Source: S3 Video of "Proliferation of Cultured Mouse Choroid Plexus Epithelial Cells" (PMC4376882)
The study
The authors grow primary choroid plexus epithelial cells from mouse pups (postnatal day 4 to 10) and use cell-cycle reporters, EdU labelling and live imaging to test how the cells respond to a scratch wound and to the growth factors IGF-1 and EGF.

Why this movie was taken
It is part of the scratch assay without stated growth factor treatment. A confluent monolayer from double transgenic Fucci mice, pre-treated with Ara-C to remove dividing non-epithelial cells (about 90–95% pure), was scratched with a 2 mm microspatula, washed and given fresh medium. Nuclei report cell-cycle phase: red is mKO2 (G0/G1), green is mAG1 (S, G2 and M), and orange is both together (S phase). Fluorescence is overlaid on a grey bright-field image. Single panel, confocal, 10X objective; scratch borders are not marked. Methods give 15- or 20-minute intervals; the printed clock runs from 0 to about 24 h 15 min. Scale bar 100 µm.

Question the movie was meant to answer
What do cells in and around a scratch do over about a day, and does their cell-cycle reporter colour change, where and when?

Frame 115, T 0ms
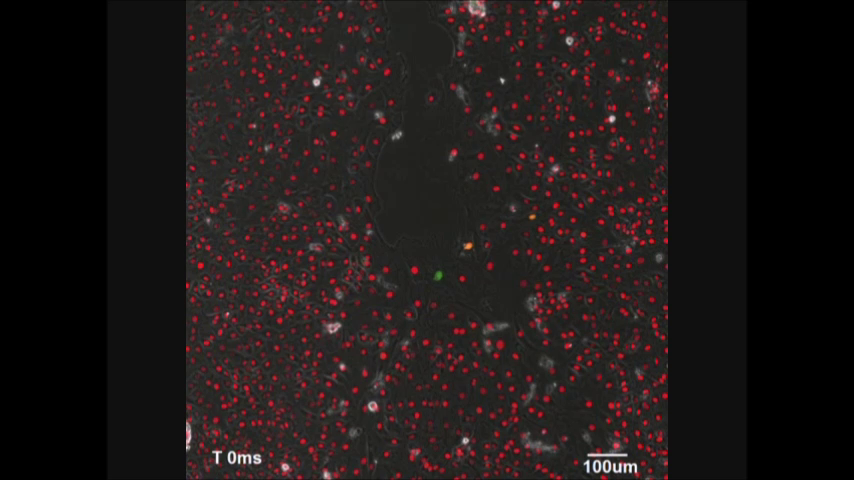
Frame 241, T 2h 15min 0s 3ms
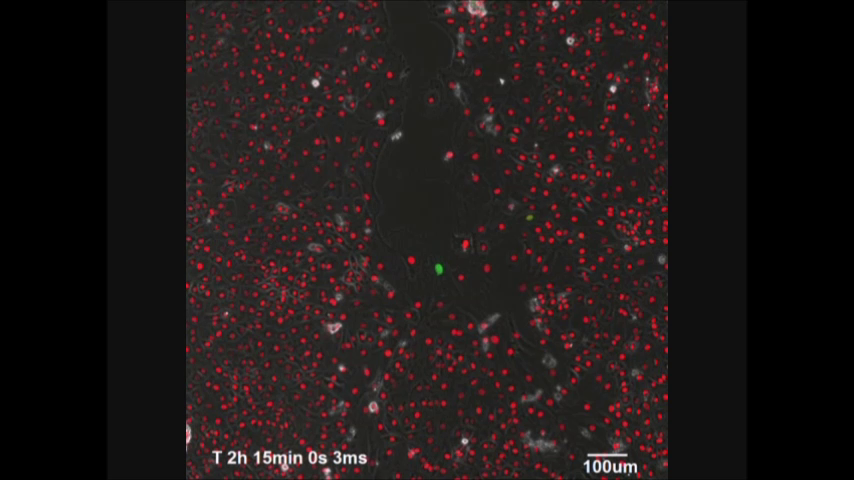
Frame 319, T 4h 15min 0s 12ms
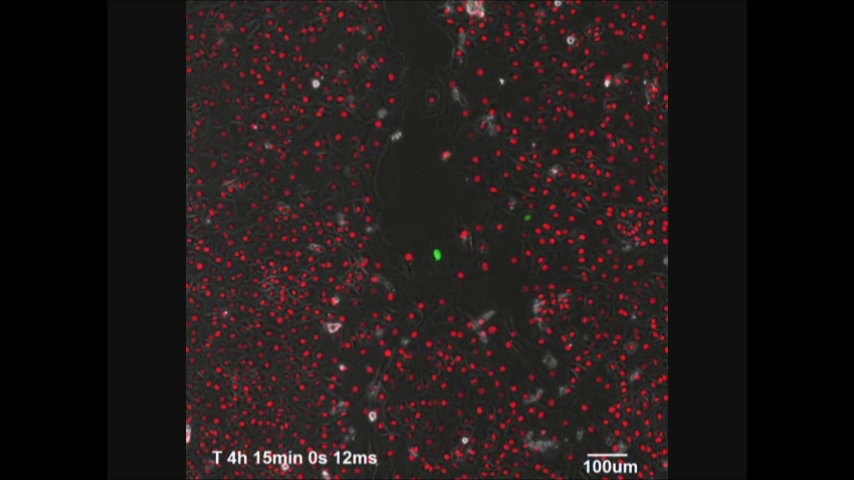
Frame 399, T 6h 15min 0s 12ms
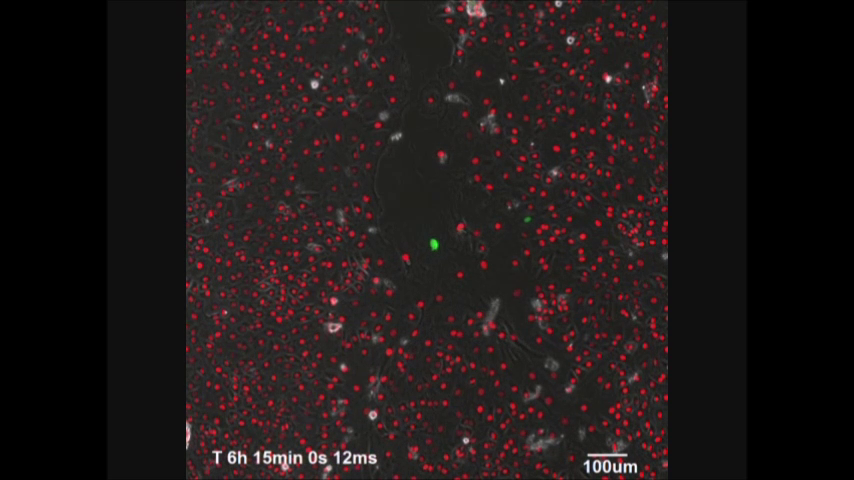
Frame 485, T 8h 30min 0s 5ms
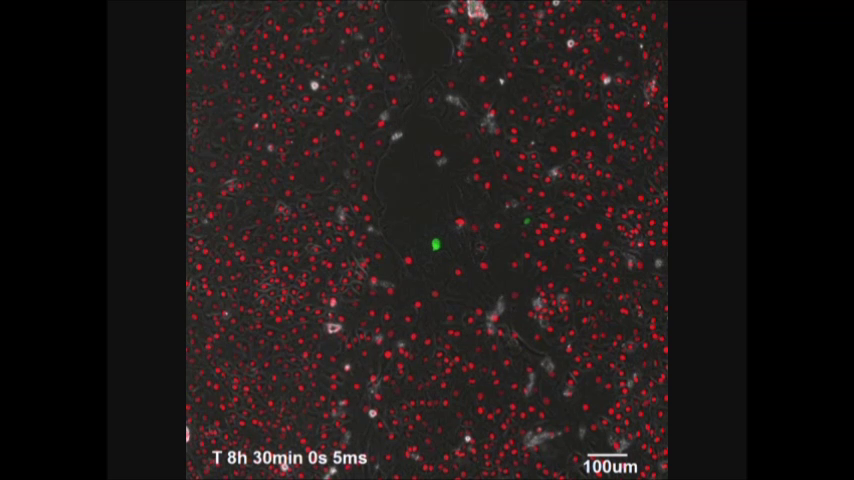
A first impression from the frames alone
A double-positive cell loses mAG1 first and stays mKO2-positive, the reverse of normal S-phase order. Seen: both reporters are present at the start, mAG1 fades between about 1 h and 2 h 15 min, and mKO2 stays steady. Known: a cell advancing into S phase should lose the Cdt1 fragment first. Inference: APC/C-Cdh1 may be re-engaged at the G1/S border soon after injury, giving an aborted S-phase entry in a cell that then migrates for a day. Only one cell does this, and bright material touches it.

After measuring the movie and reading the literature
One wound cell loses its dividing marker first
One cell inside a fresh scratch (1 of 10 two-coloured cells followed) lost the dividing-phase colour within about two hours and kept the resting-phase colour for a day, the reverse of the normal order, but why it did so was not tested.

First the limits. This is one cell, 1 of 10 clear double-positive cells followed (1 of 3 in this field, 0 of 7 in S5). No EdU, DNA content, CDK2 sensor, spectrum, pre-scratch frames or unscratched Fucci sheet exists, so neither mechanism nor injury as the cause could be tested. 

In a Fucci cell entering S phase, the red Cdt1 reporter is lost while the green geminin reporter builds up. Cell A, just inside the right border of the scratch, does the opposite. It starts orange; green holds for about an hour and is gone by 2.3 h, while red stays near its starting level for the day. S2 is the same field without bright field, and there the green still has the outline of the red nucleus. When refractile material crosses the nucleus again at about 11 h, it adds no green excess. In the same frames B loses red and keeps green, and C grows greener, so bleaching and display scaling do not explain A. 

Some measurements are less tidy. Red dips by a quarter at 1.8 h and recovers as green takes its last step down, and green has a plateau at 1.3-1.8 h, so a change of cell pose may contribute. The green/red ratio still falls from 0.51 to 0.04. 

My inference is that geminin was destroyed by APC/C-Cdh1 at or before the G1/S border. The time course is comparable with C's later green loss. Steady red suggests that the cell may never have begun replicating, so "aborted S phase" is too strong. A damaged cell, or a phagocyte with ingested material, is not excluded. 

Elsewhere the order is normal: B, late cell D, and all 7 tracks in growth-factor movie S5 go from red towards green. S4 offers no test, and the explants in S6 were only viewed. 

The paper prints cell A unmarked in Fig 2A, orange at 00:00 and red at 03:30, and describes only B and C. The S1 Fig image was not opened. The nearest opened work, PMC10338338, shows that cells past the restriction point can reactivate APC/C and leave the cycle without dividing, most often near the start of S phase. PMC12488482 shows a weak geminin pulse that falls again during exit from quiescence. What is left as new is one example in a primary choroid plexus culture in a fresh scratch: well measured, unrepeated, and not evidence about wounds in general.

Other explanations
1. Transient APC/C dip after fresh medium rather than an abort: the geminin reporter rises at 1-6 h after mitogen and falls again (PMC12488482). For: fresh medium given, cell stays red. Against: A's green is as bright as B's S-phase level and already present at 0 h, and no other red-dominant nucleus of about 840 shows it. About 0.1.
2. Debris, autofluorescence or a phagocyte that took up green material. For: refractile material touches A throughout, the nucleus is kidney-shaped at 0.5-1 h, and orange debris exists at the top edge, (478,6). Against: green shares the nuclear outline and motion; refractile material remains after green is gone; the debris green does not fade in 0-2 h, although a fixed mask shows it falling later, when it may have drifted out. About 0.15.
3. Damaged or re-spreading cell with reporter leak or disturbed turnover. For: freshly scratched, red dips transiently. Against: mKO2 would be expected to leak too, and the cell survives. About 0.15.
4. Bleaching, focus, bleed-through or compression as the whole cause: against B, C and the recovery of red; two encodings of the same recording agree. About 0.03.
5. Mitotic exit: no split seen and red was high beforehand. About 0.02.

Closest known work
Nearest, opened (passages): PMC10338338. After mitogen loss or CDK4/6 inhibition up to 15% of cells past the restriction point lose CDK2 activity, reactivate APC/C early and exit without mitosis, more often near the start of S phase. Same: APC/C-reporter behaviour of this kind without mitosis near G1/S. Different: MCF-10A, starvation or drugs, CDK2 sensor and DNA content, no wound.
Opened (passages): PMC12488482. Geminin reporter rises transiently and falls on exit from quiescence. Same: reporter loss without mitosis after medium stimulation. Different: weak signal, many cells.
Abstract only, not opened: PMC5983510 (stress returns cells to quiescence only until APC/C-Cdh1 inactivation), PMC7213986 (stress in G1 causes exit), PMC5324070 (Fucci epithelial sheet wounds).
Left as new: only one unreplicated example in a primary choroid plexus culture within a scratch. Three searches aimed at Fucci reversal or choroid plexus wounds found no such report; they match titles and abstracts only.

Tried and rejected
Grey overlap as the source of green: rejected with S2 and the blue-channel test. Global green loss or bleaching: rejected by B and C. Two overlapping nuclei with one leaving: centroids agree and no green object departs, but resolution is limited. Independent repeat: sought in S4 and S5, none. My earlier count of 6 tracks in S5 was wrong; a check lists 7. The S2 list in a check also holds many weak, static green-excess tracks near threshold (green 14-25); they were taken as debris or compression noise and not checked one by one. The fixed-mask debris trace fades over many hours and is unreliable because the object sits at the image border.

